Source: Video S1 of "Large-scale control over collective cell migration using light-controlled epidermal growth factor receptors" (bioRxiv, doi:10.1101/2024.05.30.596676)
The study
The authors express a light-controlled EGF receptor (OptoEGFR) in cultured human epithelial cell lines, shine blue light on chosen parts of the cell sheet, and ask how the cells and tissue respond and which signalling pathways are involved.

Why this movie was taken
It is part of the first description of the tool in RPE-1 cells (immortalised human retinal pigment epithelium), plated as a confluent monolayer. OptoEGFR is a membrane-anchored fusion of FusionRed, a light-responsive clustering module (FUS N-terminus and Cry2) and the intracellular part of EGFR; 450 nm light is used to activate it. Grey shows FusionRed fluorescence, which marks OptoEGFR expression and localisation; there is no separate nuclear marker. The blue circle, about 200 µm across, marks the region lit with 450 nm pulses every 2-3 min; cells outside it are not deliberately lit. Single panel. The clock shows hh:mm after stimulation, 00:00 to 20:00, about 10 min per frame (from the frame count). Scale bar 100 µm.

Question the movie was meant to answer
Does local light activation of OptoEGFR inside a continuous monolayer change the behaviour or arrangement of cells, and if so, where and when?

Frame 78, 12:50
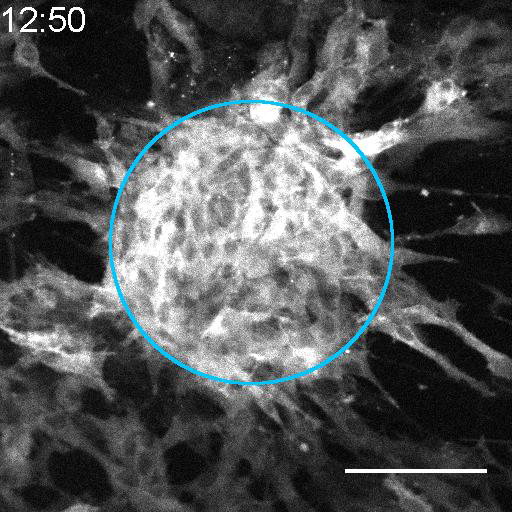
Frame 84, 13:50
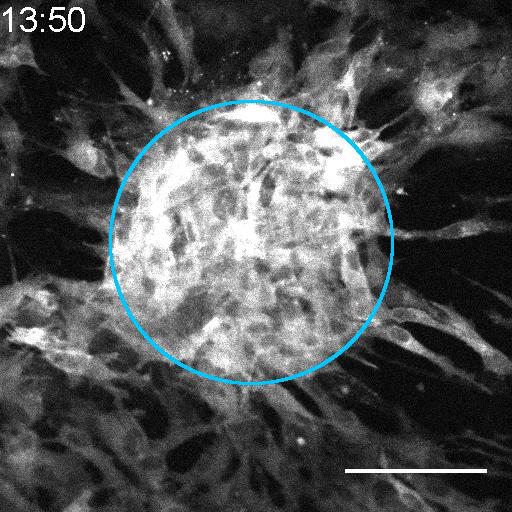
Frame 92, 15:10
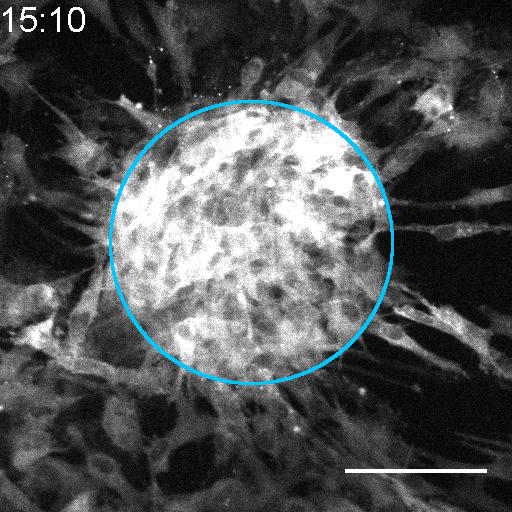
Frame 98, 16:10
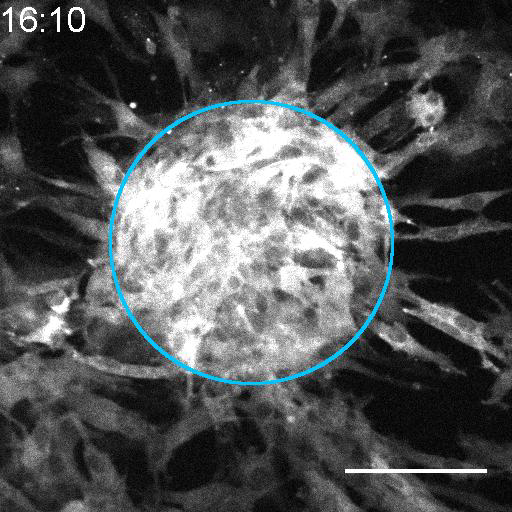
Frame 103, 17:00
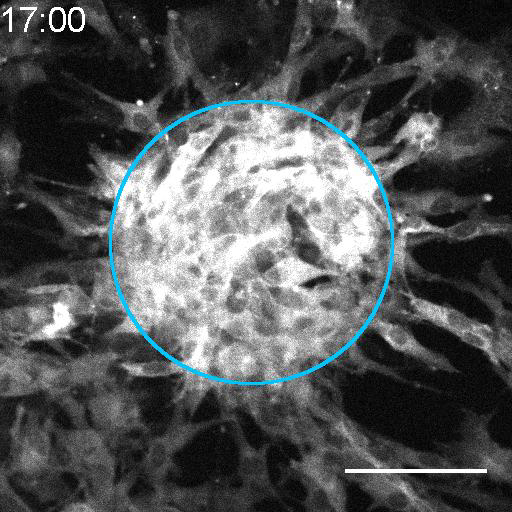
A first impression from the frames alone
The mass edge returns to the light border after being displaced inward. Seen: the right edge withdraws by roughly 25 µm around 12:20-12:40, then arriving and spreading cells refill the space, and by about 15:40 the margin again lies near the border. Elsewhere the mass neither spreads past the circle nor keeps shrinking, although cells continue to arrive. Inference: the light border may act as a set point, with cells activated and retained when they cross it and deactivated if they leave, so that cell number is absorbed by height or overlap rather than area. The drawn circle exaggerates sharpness; where it is absent (05:30, 10:10) the outline looks more irregular.

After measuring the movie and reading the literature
Retreated cell-mass edge refills to the light border
In one movie, one side of a light-gathered mass of cells pulled back by 20-30 µm and was refilled to the edge of the light within about three hours, but nothing here shows that the light border itself caused the return.

The cause proposed by the first reader, a light border acting as a set point, could not be tested here: the light was never moved, no cell was tracked leaving, and no signalling was imaged. The closest test, switching the light off, was done by the authors. The mass was still there after 43 h in darkness, so light is not needed to keep cells in place.

What can be seen is one notch in one movie. The right margin of the RPE-1 mass was near the border at 11-12 h, opened a gap from about 12:30, lay 20-29 µm inside between 13:20 and 15:20, and was back at 15:40-16:00. Close views show elongated and flat cells filling the gap. The drawn circle does not create this edge. The greatest retreat came later than first stated. The claim that the mass nowhere passes the circle fails: 24 outward excursions beyond 20 µm were counted, mostly incoming streams joined to the mass, and 16 of 21 that could be followed settled within 15 µm of the border. Of six inward excursions, five settled within 12 µm, but two are phases of the same notch and two may be gaps beside streams.

The broader rule, a steady outline while cells accumulate, has mixed support. One tissue in light of 500 µm radius kept its edge at 484-516 µm from 11 to 36 h while it brightened and filled inward. Three of four untreated RPE-1 tissues held their outline once formed. However, the one in 200 µm light in Video S4 sat about 29 µm outside the border, one in Video S7 widened, and MCF10A cells showed no sharp density edge. That arrivals are absorbed by height and density is shown by the authors for 1 mm light (Fig. 2G).

The authors' account is that cells straddling the border move in and wholly lit cells spread freely. Ordinary refilling by arriving and spreading cells, with inward drive at the border, fits what is seen and is my preferred explanation, at about 65%. It has a quantitative gap: with their spreading constant, a notch this size refills in tens of minutes, with or without border drive, whereas the real one lasted about 3 h. Refilling therefore does not identify the border as the cause. A steady noisy edge would also drift back towards its mean.

The event is real but ordinary. Its setting is explained in the source paper; only this one refilled notch is undescribed there. Moving or resizing the light under an established mass, with tracked cells, would decide the question.

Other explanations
1. Cohesion and supply without a restoring border (about 23%): cells stay because they are crowded and adherent, and any dent fills from local supply. For: survival in darkness; refilling in the model with no border flux. Against: outline steady in S4 as brightness rises, although filling of the centre could explain that.

2. Chance reversion of a noisy edge (about 10%): the slope of 1-h change on deviation (-0.46, zero at +5.7 µm) would arise from any stationary edge. One notch cannot separate this.

3. Overlay illusion (about 2%): small effect, although the outlines on the two overlay-free frames are irregular (median deviation 12.5 and 7.9 µm).

4. Reporter brightening rather than crowding: not the main cause for 1 mm light, where nuclei were measured (Fig. 2G); not separately tested in Video S1.

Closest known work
Nearest: the source preprint 10.1101/2024.05.30.596676 (opened). Same cells, border-driven accumulation, absorption by height and density, and a model. Left as new: only the description of one notch and its roughly 3 h refilling.

PMC6092124 (opened in passages): light-shaped density of E. coli; density follows a projected pattern and re-forms when it changes, but through swimming speed, without cohesion.

PMC9117307 and PMC11612157 (not opened, abstracts): bacterial confinement by optical feedback; light patterning of mammalian cultures.

Six searches found no mammalian sheet with a displaced edge shown to return to a light border; the search covers openly licensed titles and abstracts only.

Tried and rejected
- Outward half-maximum scan: tripped by dark nuclei and gaps at 20-60° (false -40 to -51 µm); replaced by cleaned masks.
- Three thresholds: median edge moves +1 to +10 µm, so no exact position is claimed.
- Regression to the border and event endings: not evidence of feedback.
- Diffusion model: went against my explanation on timing.
- S4, 200 µm light: half-maximum edge 97 µm at 4 h, 113 at 6-8 h, 129 from 10 h, about 29 µm outside the nominal border, with a saturated display. Against exact pinning.
- S4, 500 µm radius: per-angle edge median 474-496 µm, temporal SD 6-24 µm; too coarse for a notch.
- S7: left untreated tissue steady at 7 px, right widens 8 to 10 px; the peak finder also picks up background in unlit and gefitinib tissues.
- S3: FusionRed rim-inside/rim-outside falls from 1.32 at 5 h to 1.21 at 18 h. Against generality.

